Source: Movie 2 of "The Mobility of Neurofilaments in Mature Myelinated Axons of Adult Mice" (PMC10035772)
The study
The authors photoactivate tagged neurofilaments in short segments of myelinated axons in tibial nerves excised from adult male hThy1-paGFP-NFM mice (25-40 weeks), and follow the fluorescence in those segments over time to test how mobile neurofilaments are.

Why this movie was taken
It is the metabolic inhibition condition. The nerve was kept for 30 min before imaging in saline with 5.6 mM 2-deoxy-D-glucose in place of glucose plus 0.5 mM sodium iodoacetate, to inhibit glycolysis, then imaged at 37 °C. Single-channel spinning disk confocal, shown in grey: paGFP-tagged neurofilament protein M, made fluorescent by 405 nm light. Five myelinated axons are in the field, three fully in the focal plane; they run roughly horizontally. Activated regions are 5 µm long. The paper identifies small autofluorescent structures as mitochondria. Eight frames, unevenly spaced: before activation, immediately after, then 1, 2.5, 5, 10, 15 and 30 min after activation. No printed clock or scale bar.

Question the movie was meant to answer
With glycolysis inhibited, what happens over 30 min to the brightness, extent and edges of the activated regions?

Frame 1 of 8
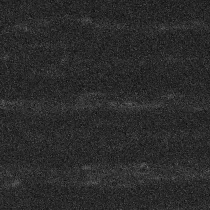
These myelinated motor and sensory axons of the tibial nerve are packed with neurofilaments, long polymers aligned with the axon that fill its interior and set its calibre. Work in cultured neurons shows that neurofilaments ride microtubules, driven by kinesin and dynein in brief, fast bouts separated by long pauses, so the population as a whole drifts slowly. Whether the dense array of a mature axon is equally mobile is what this study asks. Lighting up a 5 µm segment marks its resident filaments: departing filaments should dim the segment and carry fluorescence into its flanks, whereas parked ones should keep its edges sharp.

Here 2-deoxyglucose impedes glucose use at the start of glycolysis and iodoacetate blocks GAPDH further down. After 30 min, ATP is probably falling and the motors losing their fuel, though mitochondria could still burn other substrates, and nothing in this frame reports ATP.

At this point the paGFP-tagged neurofilament protein M is still dark, so the neurofilaments are present but unseen, and no axon has a bright segment. The faint, short streaks and spots strung along the axons are autofluorescence, which the paper assigns to mitochondria; they lie lengthwise, as mitochondria in axons usually do. This is the baseline for judging any later signal.

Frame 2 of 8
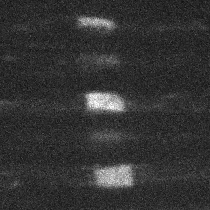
The neurofilaments in one short stretch of each axon are now visible because 405 nm light has switched on the paGFP carried on their neurofilament protein M. This is photochemistry on protein already in place, so the jump in brightness reflects neither synthesis nor transport. All five axons carry an activated segment: three are bright, and the two dim, blurred ones are probably the axons lying partly out of focus.

In the bright axons the signal fills the axoplasm nearly evenly from side to side, as expected if neurofilaments pack the whole interior, and the segments' different widths follow axon calibre. The dark gaps between axons fit unlabelled myelin and extracellular space.

The segment ends are fairly abrupt, and the flanks show only faint, autofluorescence-like streaks. Freely diffusing subunits would probably spread within seconds, so most of the tagged protein is probably held in polymer. This is the starting point; it cannot yet show whether glycolytic inhibition has stopped the filaments moving.

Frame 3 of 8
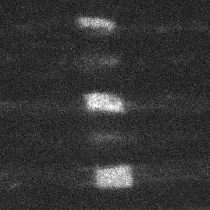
The tagged neurofilaments have stayed essentially where they were lit one minute ago. The three in-focus segments keep their length and near-even filling, and their flanks gain almost nothing. This strengthens the view that most of the tagged neurofilament protein M is in polymer, since a large free pool should have blurred the ends by now.

Two of the three, the top and lowest, are about 15% brighter, while the middle one is unchanged. Arriving filaments would be dark, so transport cannot explain the gain. Photoactivated paGFP is known to brighten for about a minute as it recovers from a dark state (PMC9410771), which probably contributes here. A small loss could hide beneath that recovery.

In cultured neurons, a moving neurofilament at roughly half a micrometre per second could cross 5 µm in about ten seconds, but most are paused at any moment. In the study's Movie 1, where filaments are moving, the flanks already begin to light up by one minute. The retention here is therefore a first hint of stalled motors, but only a hint. The middle segment's ends are slightly softer and one blurred axon is slightly fainter, which a small focus change would explain.

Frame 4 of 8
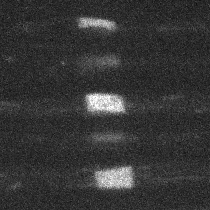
The tagged neurofilaments are still parked where they were lit 2.5 minutes ago. In the three in-focus axons the segments keep their length and near-even filling. Brightness changes little, with the middle segment about a tenth brighter and the others within about 6%, and the flanks gain no signal beyond the faint autofluorescent streaks.

The middle segment's ends look slightly crisper than at one minute, and the two blurred axons are brighter again. Spreading or transport cannot sharpen an edge, and dark flanking filaments cannot add fluorescence, so a small focus change is the likelier cause. It also means that any earlier faintness of a blurred axon was probably not loss of neurofilaments.

Any filaments moving steadily since activation, at speeds seen in cultured neurons, would have left by now, so such movers must be too few to detect here. In the study's Movie 1, where filaments are moving, the segments have by this time lost about 15% of their one-minute brightness and the flanks are filling. A mature array can therefore start exchanging within minutes, so the lack of escape here points toward motors short of ATP. Small losses are still hard to see, so the later frames are the stronger test.

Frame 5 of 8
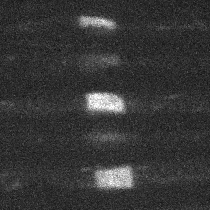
The tagged neurofilaments still hold their place five minutes after activation. The three in-focus axons keep the length, ends and near-even filling of their segments, with no convincing dimming and no fluorescence building up in the flanks on either side. Any net departure over this interval is therefore too small to see by eye.

The axons also keep their calibre, with no swelling or beading. In other injured axons, severe energy failure can let calcium in and activate calpain, which cuts neurofilaments; fragments or subunits freed that way should spread and dim the segments. Their retention argues against extensive breakdown here, so the inhibited axons still seem structurally intact.

The upper segments shift slightly sideways to the axon, the middle one looks a little rounder at one corner, and the blurred pair is fainter again. Slight tissue movement or refocusing explains these better than transport, which would carry filaments lengthwise.

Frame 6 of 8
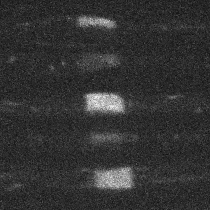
The tagged neurofilaments remain in place at ten minutes, although the three in-focus segments are now dimmer than at five, by about a sixth in the middle axon and a quarter in the other two. Their length and fairly abrupt ends are kept, and no shoulder of fluorescence grows into the flanks. If many filaments had slid even a micrometre or so, their lit portions would have crossed the borders and softened them, so most are probably not creeping along the axon.

Departure alone explains the dimming poorly. Filaments leaving a segment should light the flanks, as they clearly do by this time in the study's Movie 1, and here the flanks gain nothing. The blurred pair keeps its brightness and several autofluorescent structures become clearer at the same time, so the focal plane probably shifted. That, some bleaching, or slightly weaker illumination could account for the dip. A few fast movers diluted over a long flank cannot be excluded.

Several autofluorescent structures, probably mitochondria, lie close to where they were at five minutes. That fits stalled motors, but most mitochondria in resting nerve axons are stationary anyway (PMC3876979). The longer intervals ahead will show whether the loss continues.

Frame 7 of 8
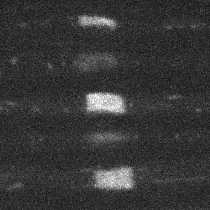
The tagged neurofilaments are still held in place at fifteen minutes, and the dimming seen at ten has largely reversed. The three in-focus segments recover by nearly a fifth, to within about a tenth of their five-minute level, with their length and fairly abrupt ends kept. Filaments arriving from the flanks are dark and bleached paGFP does not normally recover, so the ten-minute dip was mostly not departure or bleaching. The blurred pair brightens as well, so a change in focus or illumination is likely. The upper blurred segment also becomes more even and reaches about half a micrometre further at one end, as if a different depth of that axon were now in view.

No broad fluorescence builds up beside the segments. The faint spot just past one end of the middle segment lay at the same place before activation, so it is probably an autofluorescent mitochondrion and not a front of departing filaments.

In the study's Movie 1, where filaments are moving, the in-focus segments have fallen by this time to about 60–65% of their one-minute brightness and their flanks are lit. Here they hold about 85–110%. That makes stalled motors more plausible than normal long pauses or tethering in the dense array, although different nerves are being compared and ATP is not measured.

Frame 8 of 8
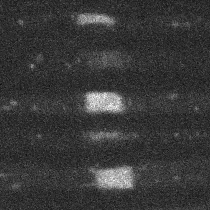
Most tagged neurofilaments remain where they were lit after 30 minutes, even across this longest interval. The three in-focus segments keep their length, and their ends are about as abrupt as at fifteen minutes. The top and middle ones are roughly a tenth dimmer and the lowest is unchanged; all three keep about 80–100% of their one-minute brightness. Axon interiors glow slightly more, but mostly as much far from the segments as beside them, so this looks like autofluorescence or focus and not escaping filaments. The fringe at one end of the lowest segment is probably an autofluorescent streak that lay near that end before activation and now touches it.

Autofluorescent structures, probably mitochondria, change more than the filaments do. Several streaks in the middle and lowest axons are now brighter, compact spots, close to where they were. They may be rounding under energy stress, though refocusing could also alter their outline.

The upper blurred segment appears displaced lengthwise by over a micrometre, while in-focus neighbours stay put. The spots in its axon have rearranged and do not show a matching shift, so either the axon moved or another depth of it came into view.

In the study's Movie 1, where filaments are moving, segments fall to about half their one-minute brightness by now, with lit flanks. Retention here fits motors starved of ATP, although ATP itself is not reported.

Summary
Neurofilaments are long polymers packed lengthwise in myelinated axons, where they set calibre. In cultured neurons, motors move them along microtubules in short bouts between long pauses. Here glycolysis was inhibited from 30 min before imaging, probably lowering ATP, although the movie does not measure it.

Before activation the tagged neurofilament protein M was dark, and only faint autofluorescence, probably mitochondrial, was visible. The 405 nm light then marked the resident filaments in five axons. By 1 min two in-focus segments brightened by about 15%, probably helped by paGFP recovering from its dark state. The in-focus segments held their place at 1 and 2.5 min, so most tagged protein was probably in polymer and not freely diffusing. They kept their length at 5 min with no axonal swelling. They dimmed by a sixth to a quarter at 10 min and largely recovered at 15 min, which points to focus or illumination. At 30 min they kept about 80–100% of their one-minute brightness, with ends still abrupt. Several probable mitochondria became compact spots, and the upper blurred segment appeared displaced lengthwise.

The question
With glycolysis inhibited, the activated regions barely spread. In the three in-focus axons they keep their length and fairly abrupt ends for 30 min, with no broad shoulder of fluorescence in the flanks (compare frames 3, 5 and 8). The fringe on the lowest segment is weak evidence of spread, because a similar streak lies near that end before activation.

Brightness is less certain. The 10 min dip mostly reverses, and the 30 min dimming of the top and middle segments is about a tenth, so focus, bleaching or a small loss could each explain it. The two blurred axons cannot settle it.

The study's Movie 1, where filaments are moving, looks very different: in-focus segments fall to about half their one-minute brightness by 30 min while their flanks light up. In other work on mouse tibial nerve, the same inhibitors cut anterograde and retrograde neurofilament spread by 98% and 71% and left the ends of the activated regions sharp at 30 min (PMC9410771). The retention here therefore fits motors short of ATP. It does not by itself show that ATP fell, and a slow residual movement could be missed.

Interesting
1. Mitochondria may be rounding. Several autofluorescent structures in the middle and lowest axons are streaks at 10 min and more compact, brighter spots at 30 min, close to their earlier positions. This could reflect fission or swelling under energy stress; brightening could also come from oxidised mitochondrial flavoproteins, which fluoresce green (PMC6125806). Confidence is low to moderate, since focus alters their outline and brightness. Z-stacks with a mitochondrial marker and a membrane-potential dye, with and without inhibitors, would test it.

2. One axon may move relative to its neighbours. The upper blurred segment appears displaced lengthwise by over a micrometre between 15 and 30 min, while autofluorescent structures in the middle and lowest axons shift by less than about 0.3 µm or not detectably. Confidence in the displaced outline is moderate; in sliding of the whole axon it is low, because the spots in that axon rearrange without a matching shift, and refocusing onto another depth of an oblique segment could look the same. Tracking labelled myelin or nodes of Ranvier in z-stacks would test it.

3. The middle segment gradually loses some of its slant between 1 and 30 min. The axon may be straightening, or its neurofilament array may be shearing slightly. Confidence is low, as refocusing could do this. Repeated z-stacks with an axonal membrane label would separate these.

